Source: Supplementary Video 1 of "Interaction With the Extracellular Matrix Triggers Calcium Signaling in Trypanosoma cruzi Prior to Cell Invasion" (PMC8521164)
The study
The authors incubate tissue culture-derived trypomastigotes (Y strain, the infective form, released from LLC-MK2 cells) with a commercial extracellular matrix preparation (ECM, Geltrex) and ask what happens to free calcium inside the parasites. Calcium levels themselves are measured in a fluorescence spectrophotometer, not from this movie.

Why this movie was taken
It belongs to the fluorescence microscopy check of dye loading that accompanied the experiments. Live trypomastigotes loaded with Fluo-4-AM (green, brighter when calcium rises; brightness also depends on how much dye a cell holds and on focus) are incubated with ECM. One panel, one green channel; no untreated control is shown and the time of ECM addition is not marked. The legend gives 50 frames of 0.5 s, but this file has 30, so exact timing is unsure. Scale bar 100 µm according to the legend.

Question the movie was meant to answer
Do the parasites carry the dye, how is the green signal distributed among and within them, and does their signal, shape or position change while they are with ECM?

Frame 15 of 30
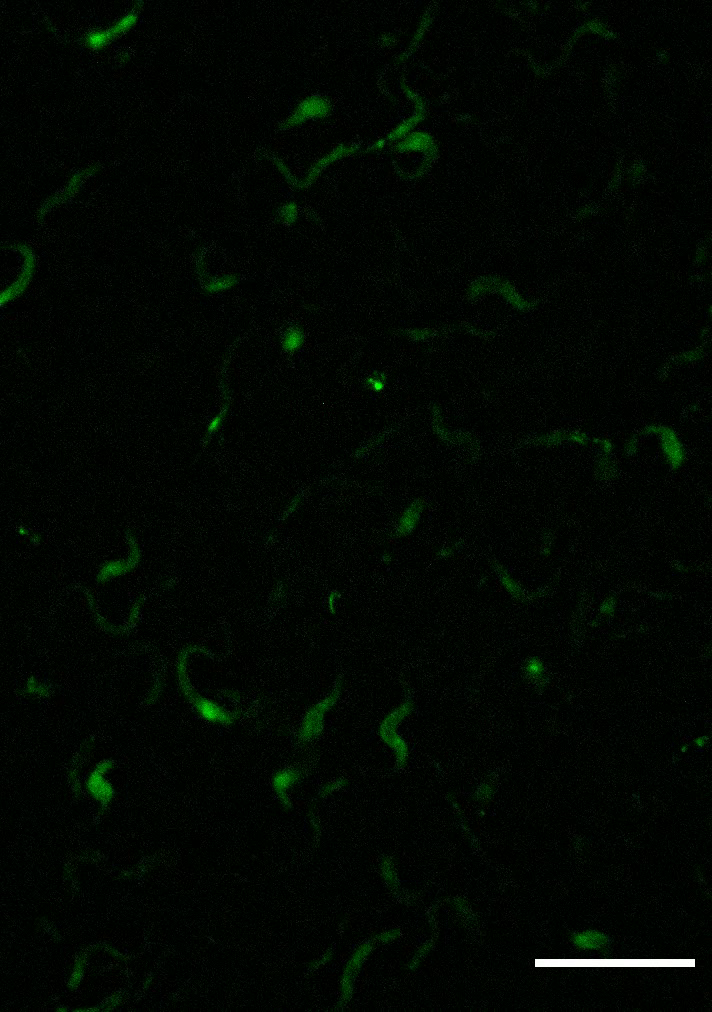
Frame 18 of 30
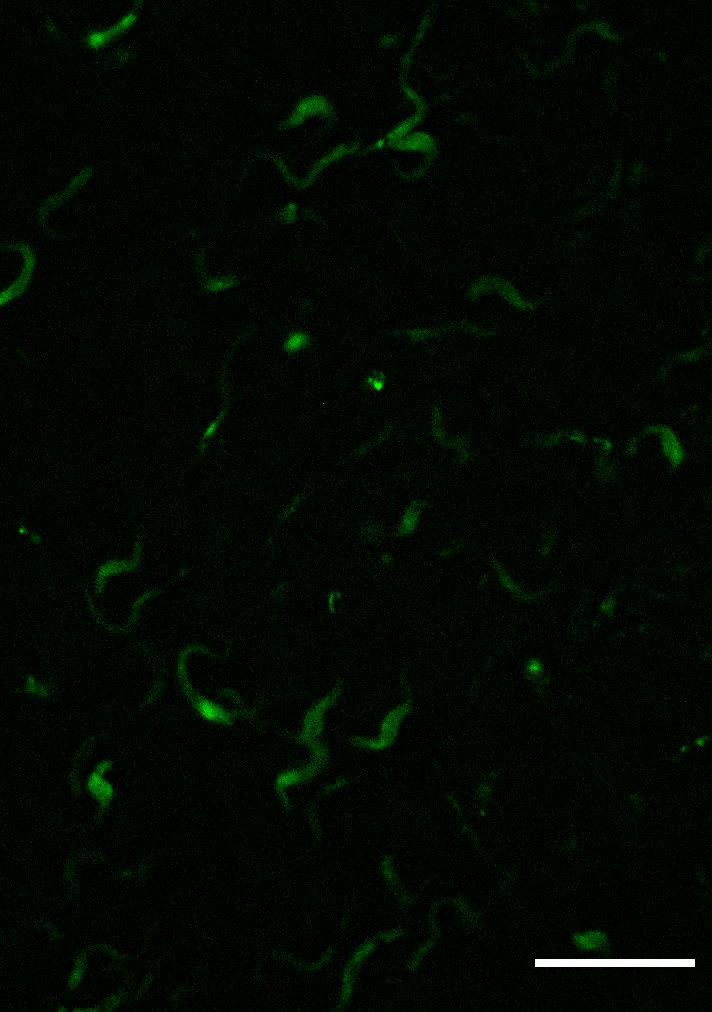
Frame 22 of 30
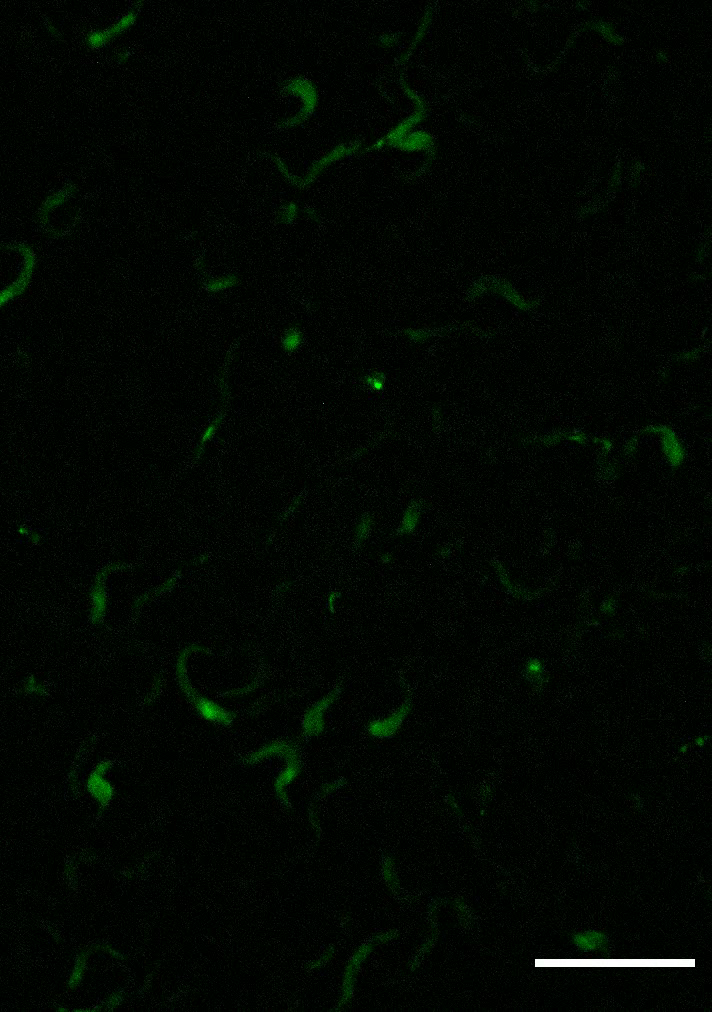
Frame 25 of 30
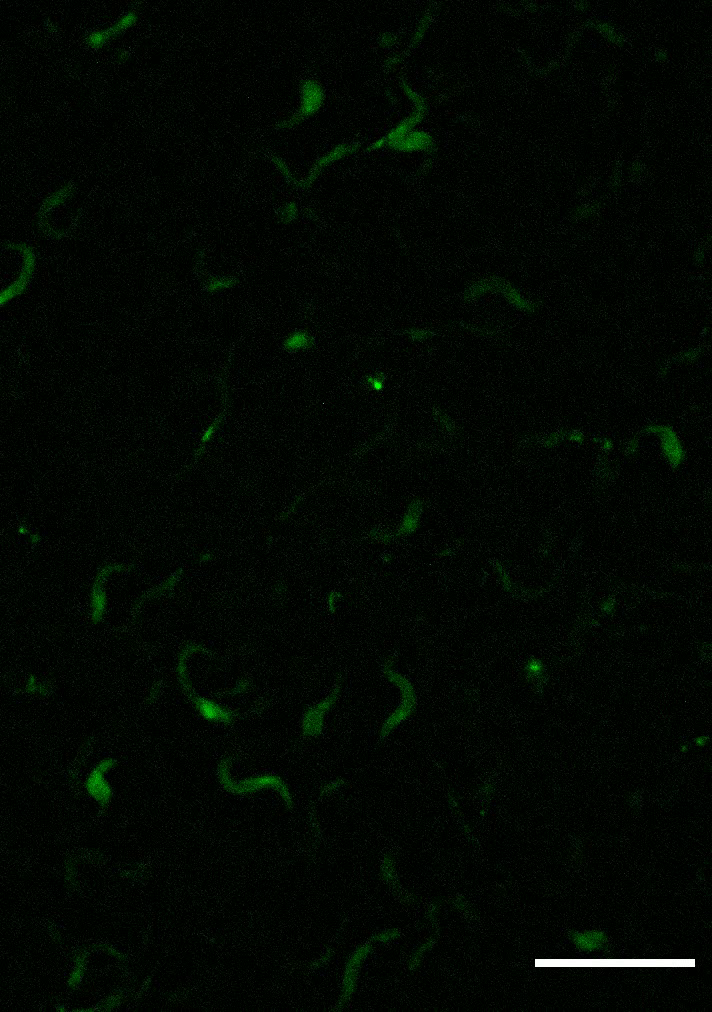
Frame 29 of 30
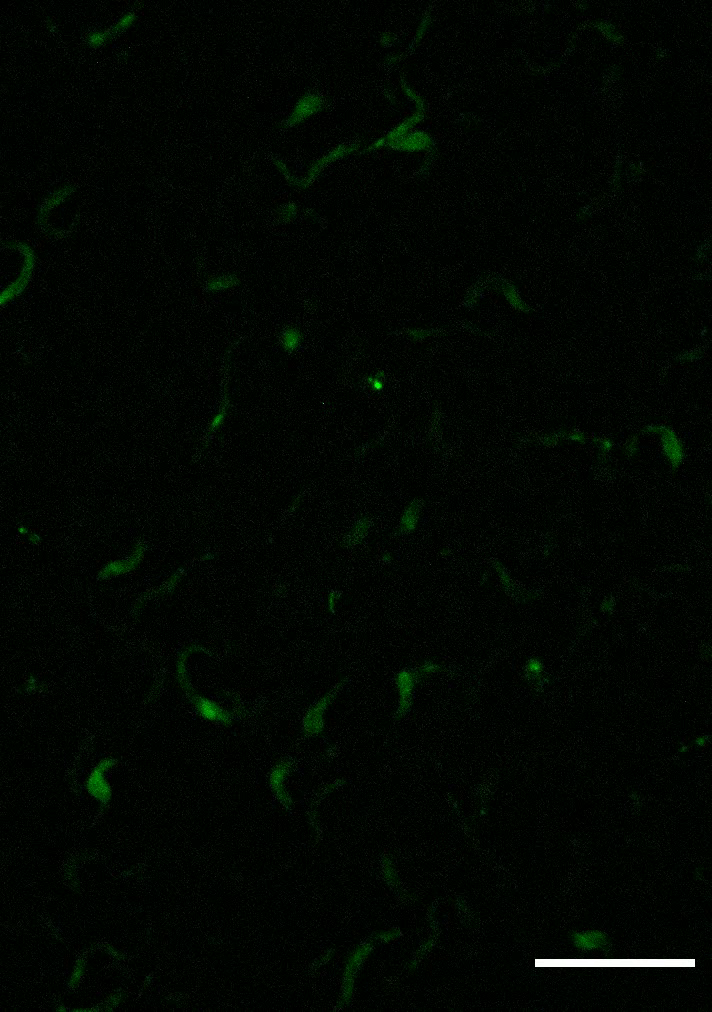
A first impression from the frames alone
One parasite brightens in place in a single step, then slowly dims. Seen in frames: in frame 12 only dim traces of the body are visible. In frame 13 the whole body is bright, with a particularly bright lower end, and it stays bright to about frame 16. It then dims steadily to the end with nearly the same outline. No neighbour brightens with it. Established knowledge: Fluo-4 brightens when calcium binds, and trypomastigotes can take in calcium from outside or release it from stores. Inference: a fast rise, short plateau and slow fall fit a calcium transient confined to one cell, possibly started by a local contact or a brief membrane leak. The main rival is a body that tilted flat into the focal plane and drifted out again. The dimmer end gained more and a faint piece just below dimmed at the same time, which keeps that rival alive.

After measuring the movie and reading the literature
One parasite suddenly lights up, then fades
In one movie of dye-loaded Chagas parasites, one still parasite (1 of 43 still objects measured) became several times brighter within one or two frames without clearly changing shape, then lost about two thirds of the gain, which fits a sudden calcium rise in that cell but was never tested against a control.

What could not be tested comes first. The movie has one green dye, one plane, no viability dye and no control, and the paper has no other movie. So the brightening can be measured, but its cause is inferred.

Seen: of 43 still objects, one stepped up at frame 13. It is a still trypomastigote near the top left edge. For 11 frames it shows a dim lower end, a brighter upper end and a thin bridge. It brightens weakly in frame 12 and fully in frame 13. The lower end gains 11x, the middle 8x, the extension at the top border 9x, and the already bright upper end only 3x. It peaks at frames 15-16 and keeps about one third of the gain to the end. Still neighbours mostly fade. The folds are display values: part of the dark background sits at zero, and a hidden offset could bring the 11x down to 6-9x.

The first reader's main doubt was a body tilting into focus. Against it, edges do not sharpen. In the lower half the earlier picture is a 0.09 copy of the later one (r = 0.98), and in both halves blurring does not improve the match. For it, the two ends gained unequally, so one scale factor explains only about half of the whole-body pattern. The upper centroid moved 1.3 px, and a piece below dimmed at the same time, although 16% of 98 tracked spots show a fall that large at some point. A constant patch plus one rising and falling pattern describes the body well, but this model was built from the same frames. Trapped, non-responding dye is my inference. I leave focus at about 13%.

A calcium rise in this cell is the best account, about 80%. A failing membrane followed by dye loss, or a transient that recovers, would look the same. I withdraw the reading that calcium reached saturation: the lower end exceeds the expected ceiling of 8-9 fold, so the fold cannot be turned into a calcium level.

The paper uses this movie only to show dye loading and reports slow bulk rises; all six figures were viewed. The nearest opened work, PMC5302059, imaged single T. cruzi and saw no calcium oscillation. What is left as new is one event in one cell. Nothing links it to ECM. It merits recounting with a calcium-insensitive dye, a viability dye, and ECM-free and calcium-free controls.

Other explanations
1. Body tilting or dropping into focus (about 13%). For: unequal gain of the two ends, whole-body R2 0.55, ~1.3 px upper shift, piece below falling to ~0.6 at frames 13-14 (16% of 98 spots show such a fall at some time, so weak), and noise rising from frame 13. Against: no blur model helps in either half, edges do not sharpen, and the upper end was already sharp and bright yet tripled. A tilt without blur, as in a thin optical section, is not fully excluded; the microscope settings for the video are not given in the passages read.
2. A second parasite landing on the same place (about 4%). For: a swimmer appears suddenly elsewhere. Against: both old end points and bridge line up within 1-2 px.
3. Illumination, splice or display change (about 3%). Against: neighbours only 0.90 to 0.94 at the step; frame 12-13 correlation 0.971 is ordinary; 42 of 43 still objects do not step. Missing frames cannot be excluded (legend 50, file 30).
4. The ordinary ECM response in the paper (not a sole account): about 1.4x over 1-2 min in bulk (conversion inferred), while still neighbours here mostly fade.

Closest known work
Nearest opened: PMC5302059 (passages). R-GECO1 in single T. cruzi; trypomastigotes 85 +/- 39 nM, 'Ca2+ oscillation was not detected at any stage'; indicator saturated only with ionomycin. Same organism, stage and single-cell imaging; differs in no ECM and no spontaneous rise. Left as new: one in-place step and decay in one free trypomastigote with ECM, cause untested.
PMC8521164 (source, opened): same cells, dye and ECM; slow bulk rise needing outside calcium, and an abrupt bulk step on Triton X-100. Differs: no single-cell event.
PMC3515895 (passages) and PMC6027440 (passages): reviews saying parasite calcium rises during host-cell interaction, citing Moreno et al. 1994, not opened. Differs: host cells.
PMC7247012 (abstract only, not opened): Fluo-4 in mammalian cells brightens within 1 ms of membrane poration. Same kind of signal, other cells.
PMC2628741 (passages): peptide damage to trypanosome membranes; no calcium trace in passages returned.

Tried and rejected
Rejected as main account: drift, saturation, global gain change, duplicated or spliced frames; focus, by widths, gradients and blur models in both halves; a replacing swimmer. Withdrawn after checking: reading the fold as a near-saturating calcium level (black-level clipping possible), and the idea that bulk ECM responses hide such events (one event only). The search for other rises found the strongest other fixed-point hit to be a moving parasite; in the still-object list a second object reached 2.05x in some window and was not inspected, and smaller hits were not each viewed. Frame 12 onset (2-3 SD) is too weak to claim a wave from one end. Ten literature searches of open PMC titles and abstracts found no such step in free trypomastigotes.

